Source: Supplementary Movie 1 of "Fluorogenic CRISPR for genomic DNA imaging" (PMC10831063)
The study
The authors build a genetically encoded CRISPR system (fCRISPR) for imaging chosen genomic loci in living human cells. It combines dCas9, a guide RNA carrying Pepper RNA hairpins, and a fluorescent protein fused to a degron (tDeg). The fusion protein is designed to be degraded unless it is bound to Pepper.

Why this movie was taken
To follow labelled chromosomal loci over a short time at a high frame rate. Living U2OS human bone osteosarcoma cells were transfected with fCRISPR targeting a repetitive region of Chromosome 3. Red is the tdTomato-tDeg reporter, marking the targeted Chromosome 3 loci; no other colour is described for this movie. Single panel, spinning-disk confocal, 34 images 0.3 s apart (about 10 s), displayed at 6 frames/s. A title is overlaid on the opening frame, and a clock in seconds is printed at lower left in later frames. The scale bar carries no printed value; the related figure image uses 5 µm, but whether that applies here is not stated.

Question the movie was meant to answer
How do the positions of the labelled Chromosome 3 loci behave over about 10 s in a living cell?

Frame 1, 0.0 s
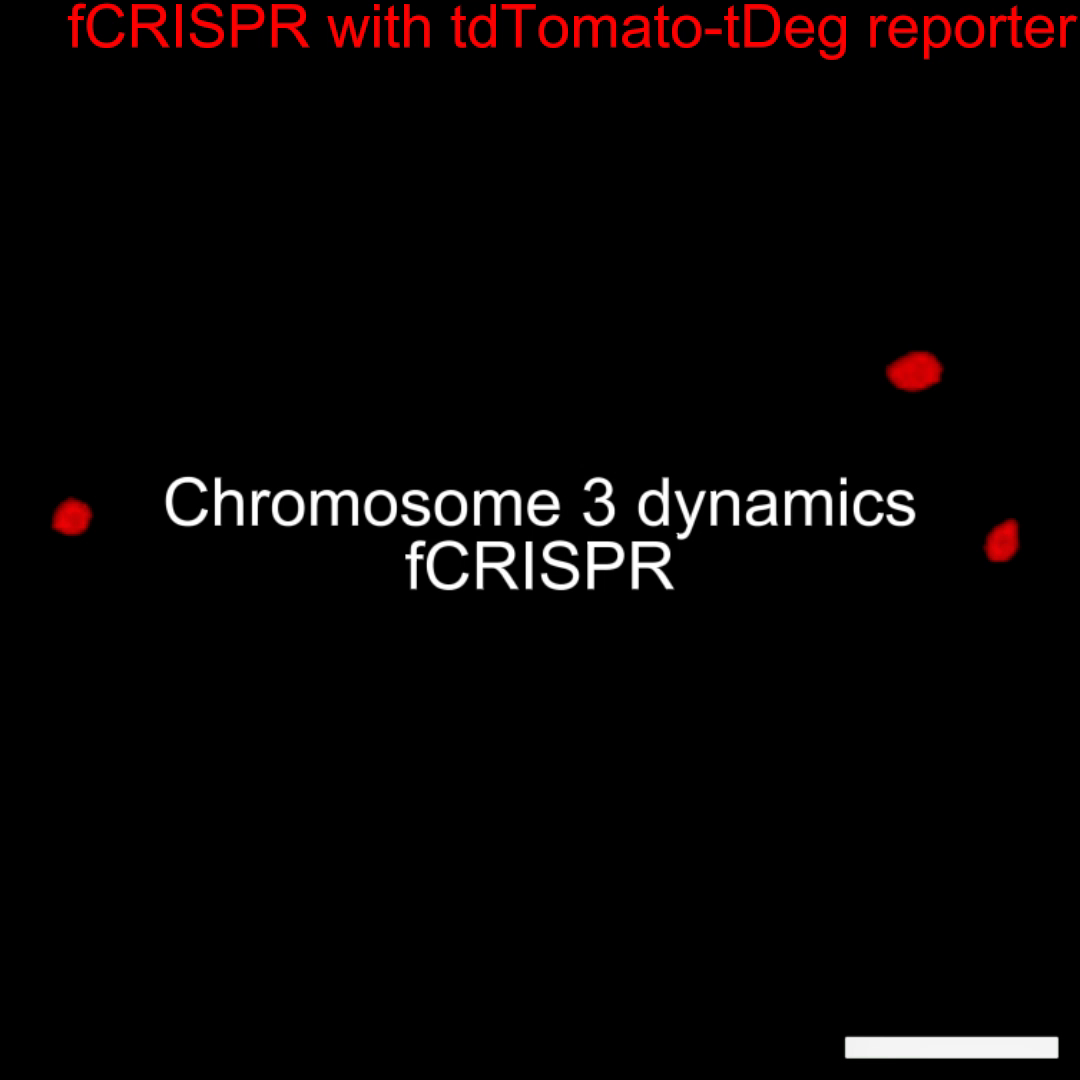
Each labelled locus is a repetitive stretch of Chromosome 3 where many copies of dCas9, which binds DNA without cutting it, sit side by side. Their guide RNAs carry Pepper hairpins that hold tdTomato-tDeg. Pepper binding is designed to shield the degron, while unbound reporter goes to the proteasome, so signal should survive mainly where the RNA is present and concentrate where the repeats gather many complexes.

The cell now shows three separate tdTomato foci, two relatively near each other and one far across the field. They probably mark Chromosome 3 copies in different territories of one interphase nucleus; three would fit the aneuploid U2OS karyotype, although no nuclear marker shows the boundary and other copies could lie out of focus. The dark surroundings fit efficient removal of free reporter, but display contrast could also hide a weak background. One focus of the nearby pair is larger and elongated, perhaps an extended array or poorly resolved sister loci; blur prevents a choice.

In other interphase cells, thermal forces and ATP-dependent activity jiggle chromatin, while the polymer's connections and crowded surroundings confine it. The next 10 s will test whether these loci jitter locally, travel, or shift together as the nucleus moves. A single frame cannot yet show motion.

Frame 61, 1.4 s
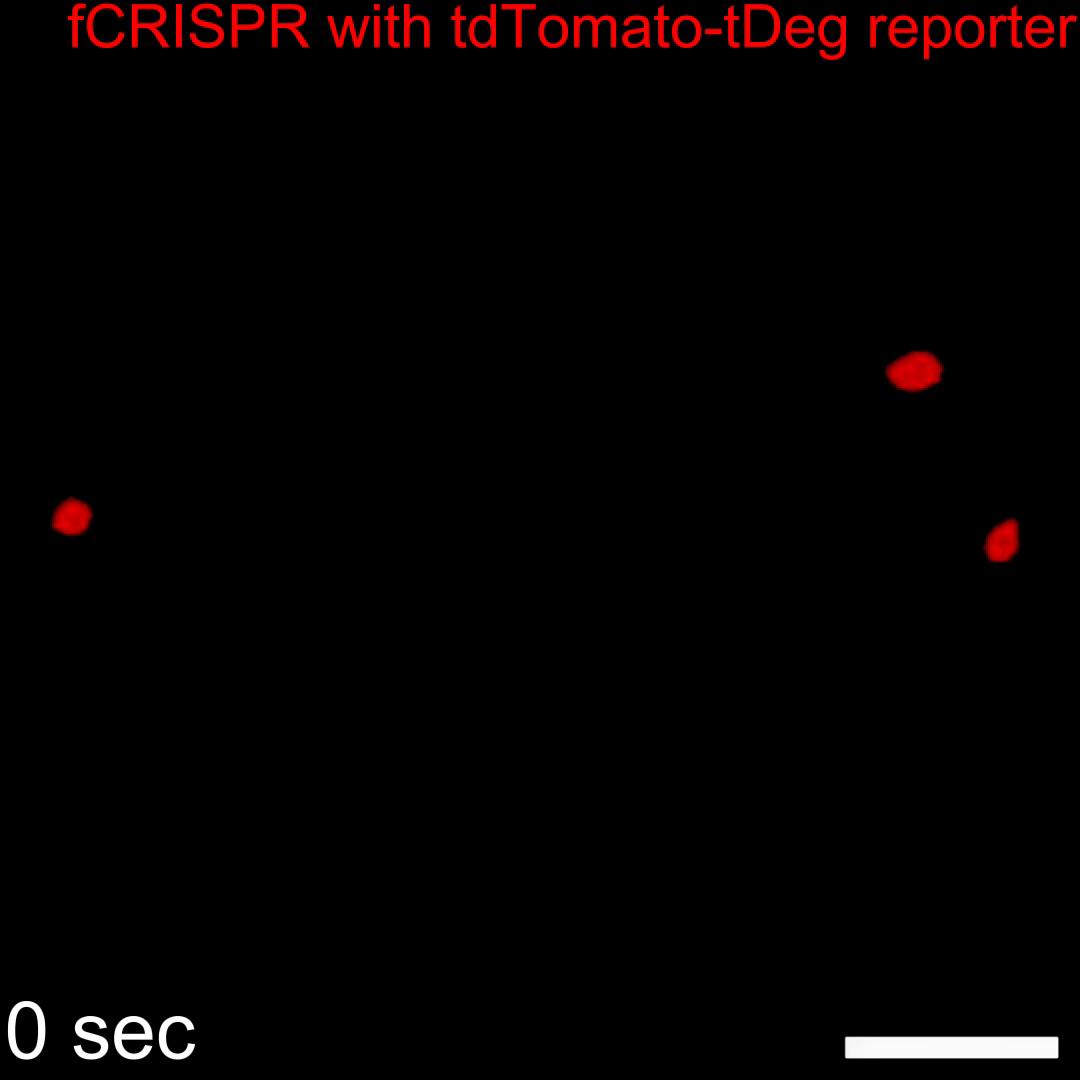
The Chromosome 3 loci have not visibly changed, and probably no biological time has passed. The movie's own clock still reads 0 s, so the opening title was most likely laid over the same first image, and the 10 s observation starts here. All three tdTomato-tDeg foci keep the same positions and outlines, including the elongated member of the nearby pair. This stillness therefore can't be taken as evidence that chromatin is immobile or tightly confined, nor that the reporter stays stably bound.

With the title gone, the region between the distant focus and the pair shows no further locus, which supports the count of three in this focal plane. The loci's current positions are the reference for judging whether each one later jitters independently, as local chromatin motion would predict, or all shift together, as nuclear movement or stage drift would.

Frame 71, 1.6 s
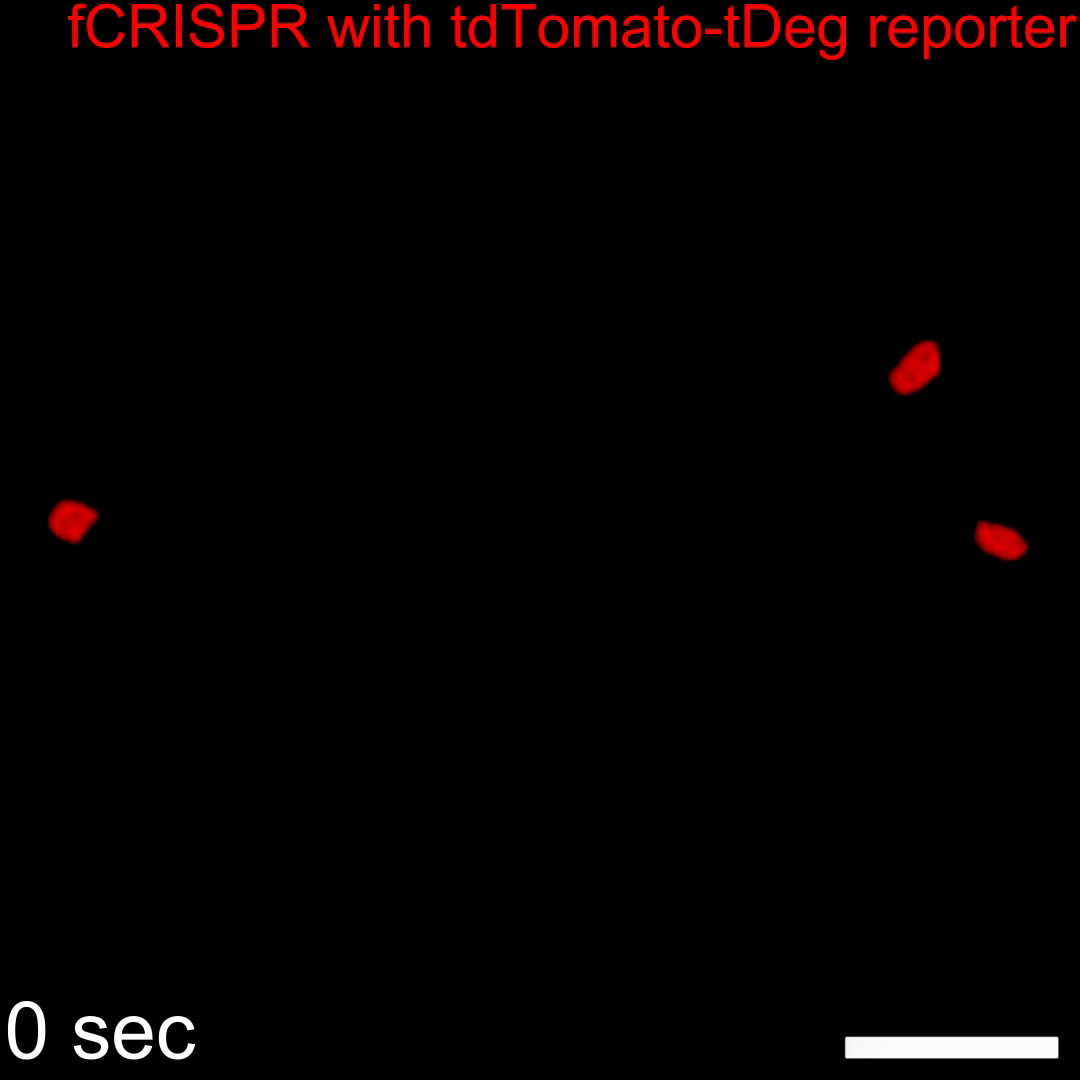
The Chromosome 3 loci hold their places across what is probably the first real 0.3 s step, as expected if the surrounding chromatin polymer restrains them. Each focus stays centred within a small fraction of its own width. The distant locus and the larger one of the pair shift very slightly in opposite directions, giving no sign of the nucleus or stage carrying all three together, though such small shifts could be measurement noise.

The outlines change much more: the larger focus tilts, its neighbour's long axis swings to a new direction, and the distant focus gains a corner. The repeat arrays could be flexing or turning, but few photons and a hard display cutoff could reshape such small spots just as easily. This weakens my earlier reading of the larger focus's elongation as an extended array or sister loci.

The clock still reads 0 s, so it probably shows whole seconds and was weak evidence for the earlier lack of elapsed time.

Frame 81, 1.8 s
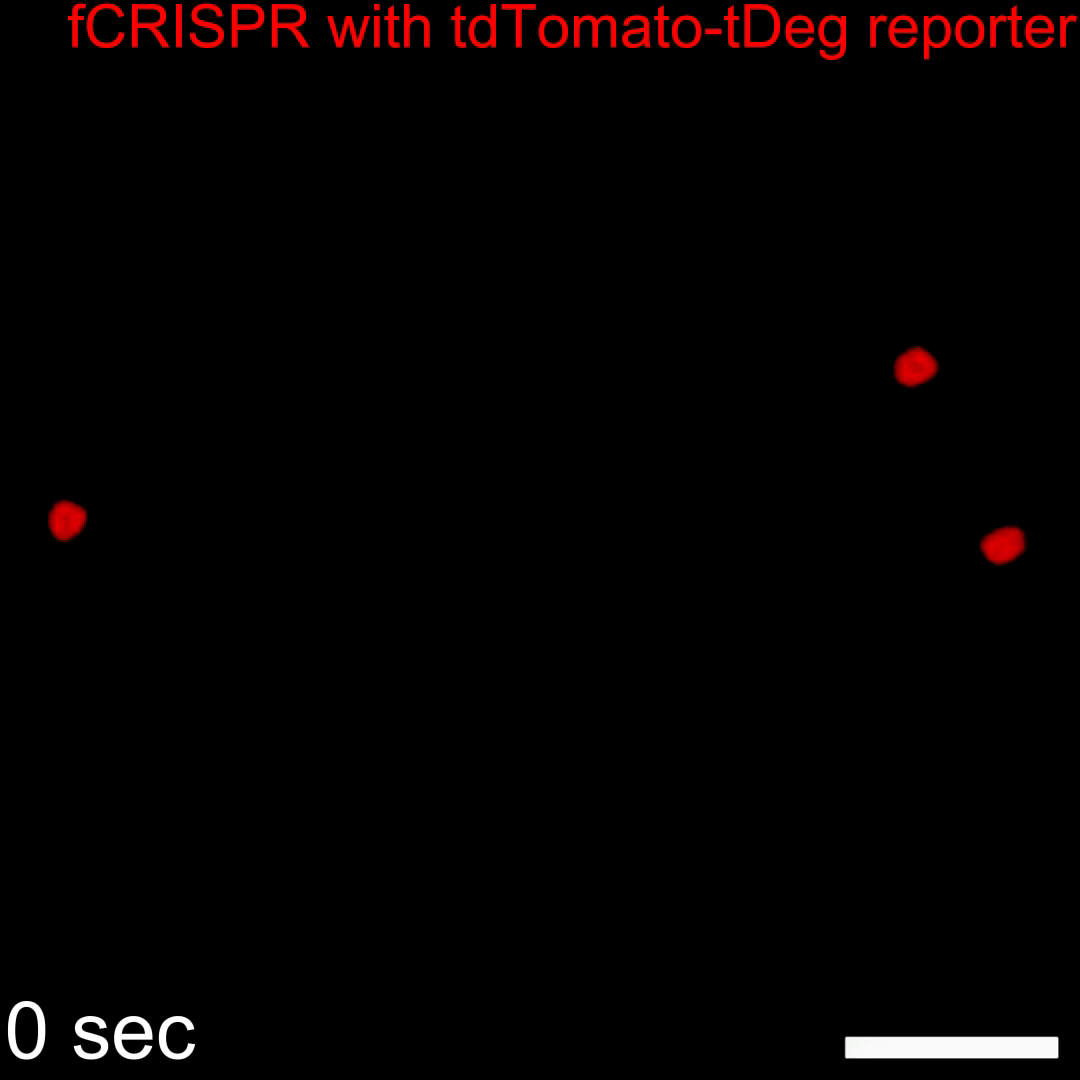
The Chromosome 3 loci remain locally held over the next step, probably another 0.3 s, with no common displacement that would point to the nucleus or stage moving. The upper member of the pair stays centred, and its neighbour shifts by about a tenth of its width. The distant locus's apparent shift away from the pair comes mostly from losing the corner gained a step earlier; its far edge hardly moves. These steps fit small, independent jitter of tethered chromatin, but are close to what outline changes alone could produce.

All three foci are now compact and similar in size. The upper one has lost its elongation, so its earlier shape no longer supports a stable extended array or fixed, separated sister loci. Brief array flexing, movement slightly out of focus, or photon noise could each explain the rounding. The smaller outline probably doesn't mean that reporter was degraded, because proteasomal turnover usually takes far longer than this.

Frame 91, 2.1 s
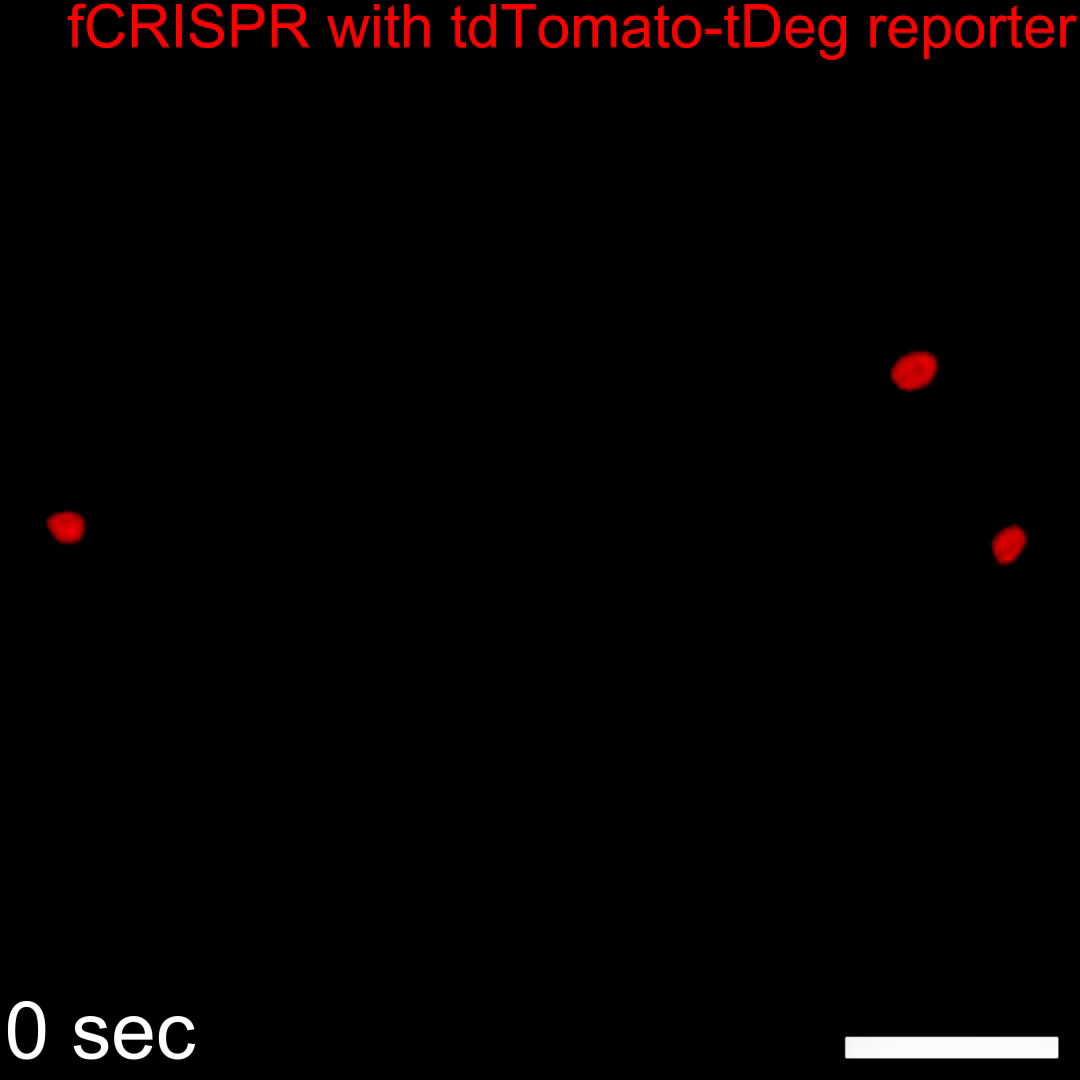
The Chromosome 3 loci continue to make small, separate movements while staying in their own neighbourhoods, as jitter of tethered chromatin would predict. The upper locus of the pair shifts by about a tenth of its width toward its neighbour, with its leading and trailing edges moving together, so this is more likely a true displacement than an outline change. The distant locus moves in roughly the same direction, but its trailing edge retreats much more than its leading edge advances, mixing motion with shrinkage. The lower locus loses signal on one side only, so its apparent shift is weak evidence of movement. Because it doesn't share the others' displacement, the nucleus or stage carrying all three together remains unlikely.

The upper focus is oval again and the other two are smaller, so the uniform roundness of a step ago was transient. Changes this quick and reversible probably reflect photon noise, focus or brief array flexing, rather than reporter loss or lasting chromatin remodelling.

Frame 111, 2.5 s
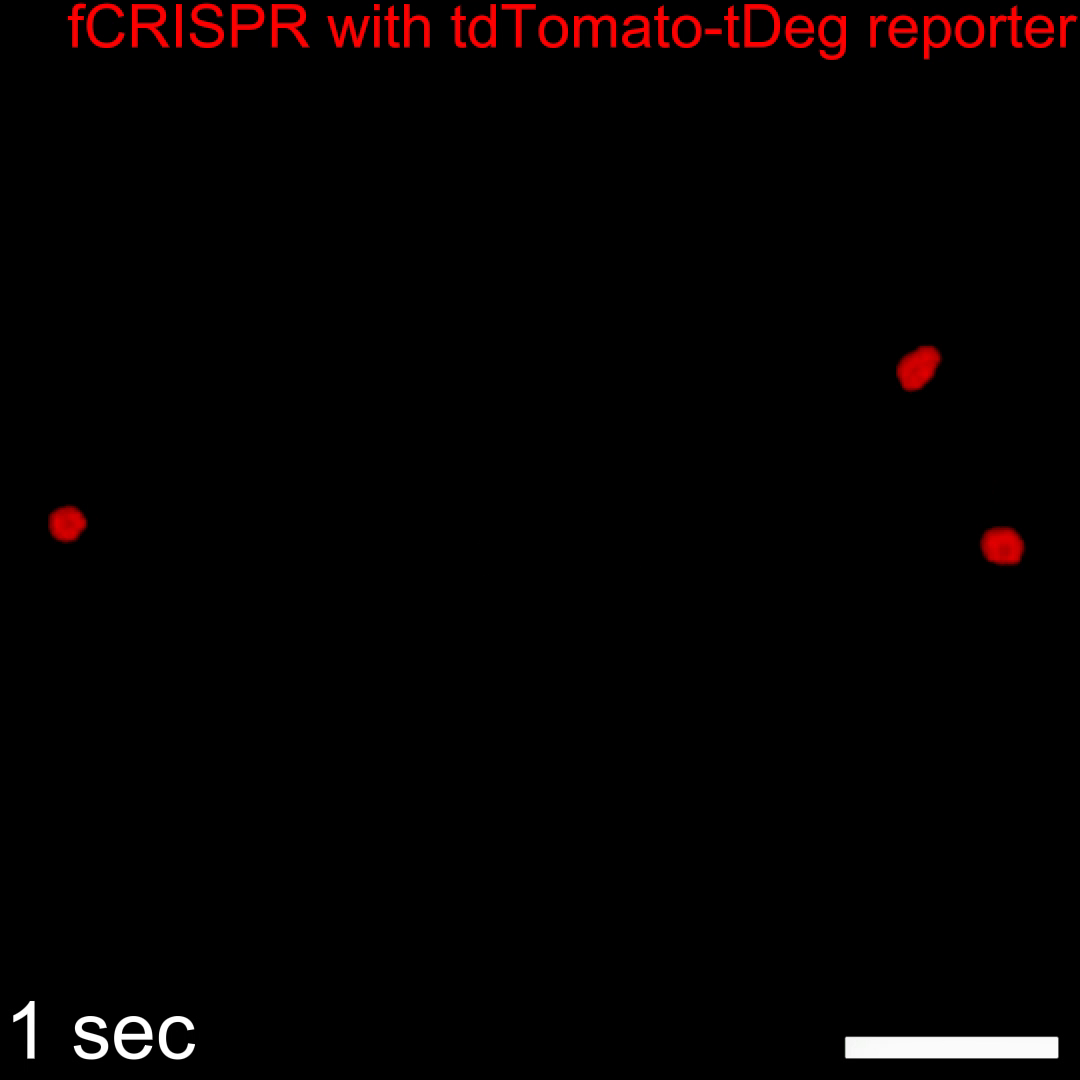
The Chromosome 3 loci still jitter separately within their own neighbourhoods over about 0.6 s. The upper and lower loci shift in opposite lateral directions by a small fraction of their widths, while the distant one barely moves, again arguing against the nucleus carrying all three. The lower locus's shift is partly apparent, because its outline mainly expands on the side facing the distant locus. This rapid recovery of size supports the view that its earlier shrinkage came from noise or focus, not reporter loss.

The upper focus is broad midway through, then narrows to a waisted shape. Array flexing or two partly resolved sister loci could do this, but one such outline is weak evidence for either. A small extra spot, about a third of the lower focus's area, appears for one acquisition roughly 1.2 µm from it, if the scale bar is 5 µm, and then vanishes. Its peak matches that of the foci while the rest of the field stays empty, so simple background noise is a weak explanation. Labelled complexes or a stray array segment briefly in focus are possible, but one sighting cannot establish a fourth locus or a separating sister.

The clock now reads 1 s, consistent with whole-second counting.

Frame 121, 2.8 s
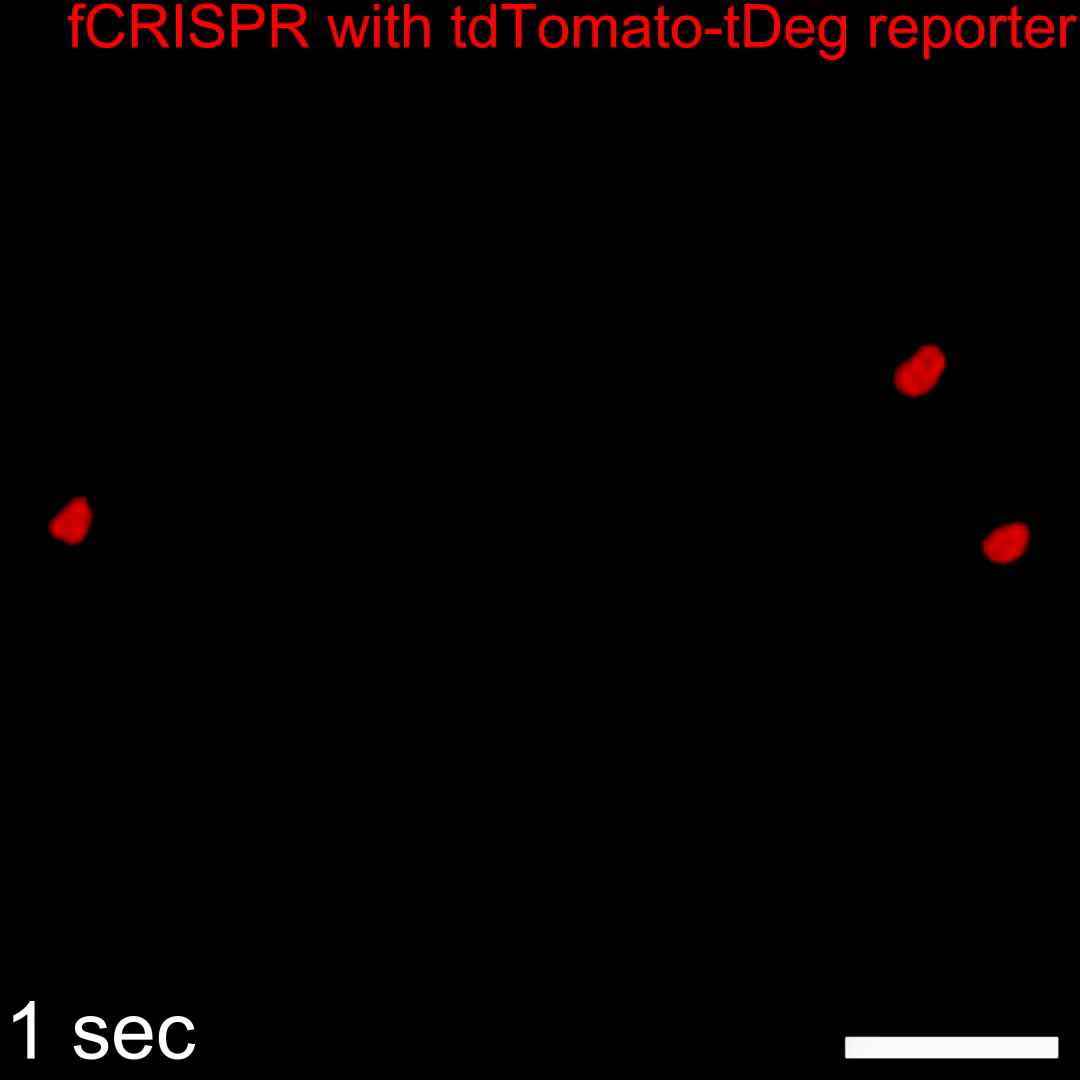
The Chromosome 3 loci stay in their own neighbourhoods, but for the first time they share an elongation, so a common cause must be considered alongside independent chromatin jitter. All three foci now lie along roughly the same diagonal, although the distant and lower ones were nearly round just before. Those two also shift the same way along it, by about a tenth of their lengths or slightly more. The upper focus extends at both ends, and its centre shifts by about 0.1 µm if the scale bar is 5 µm, almost as far as the others but across the diagonal rather than along it.

Separate repeat arrays have no obvious reason to align so quickly. A slight movement of the nucleus or stage during exposure could stretch all three, but the upper locus's different direction doesn't fit a simple rigid shift, and three noisy outlines could align by chance. My earlier case against shared movement is therefore weaker for this interval.

The upper focus keeps its waist, which slightly favours a real two-part structure, such as an extended array or partly resolved sister loci. All three foci are somewhat larger, again giving no sign of reporter loss.

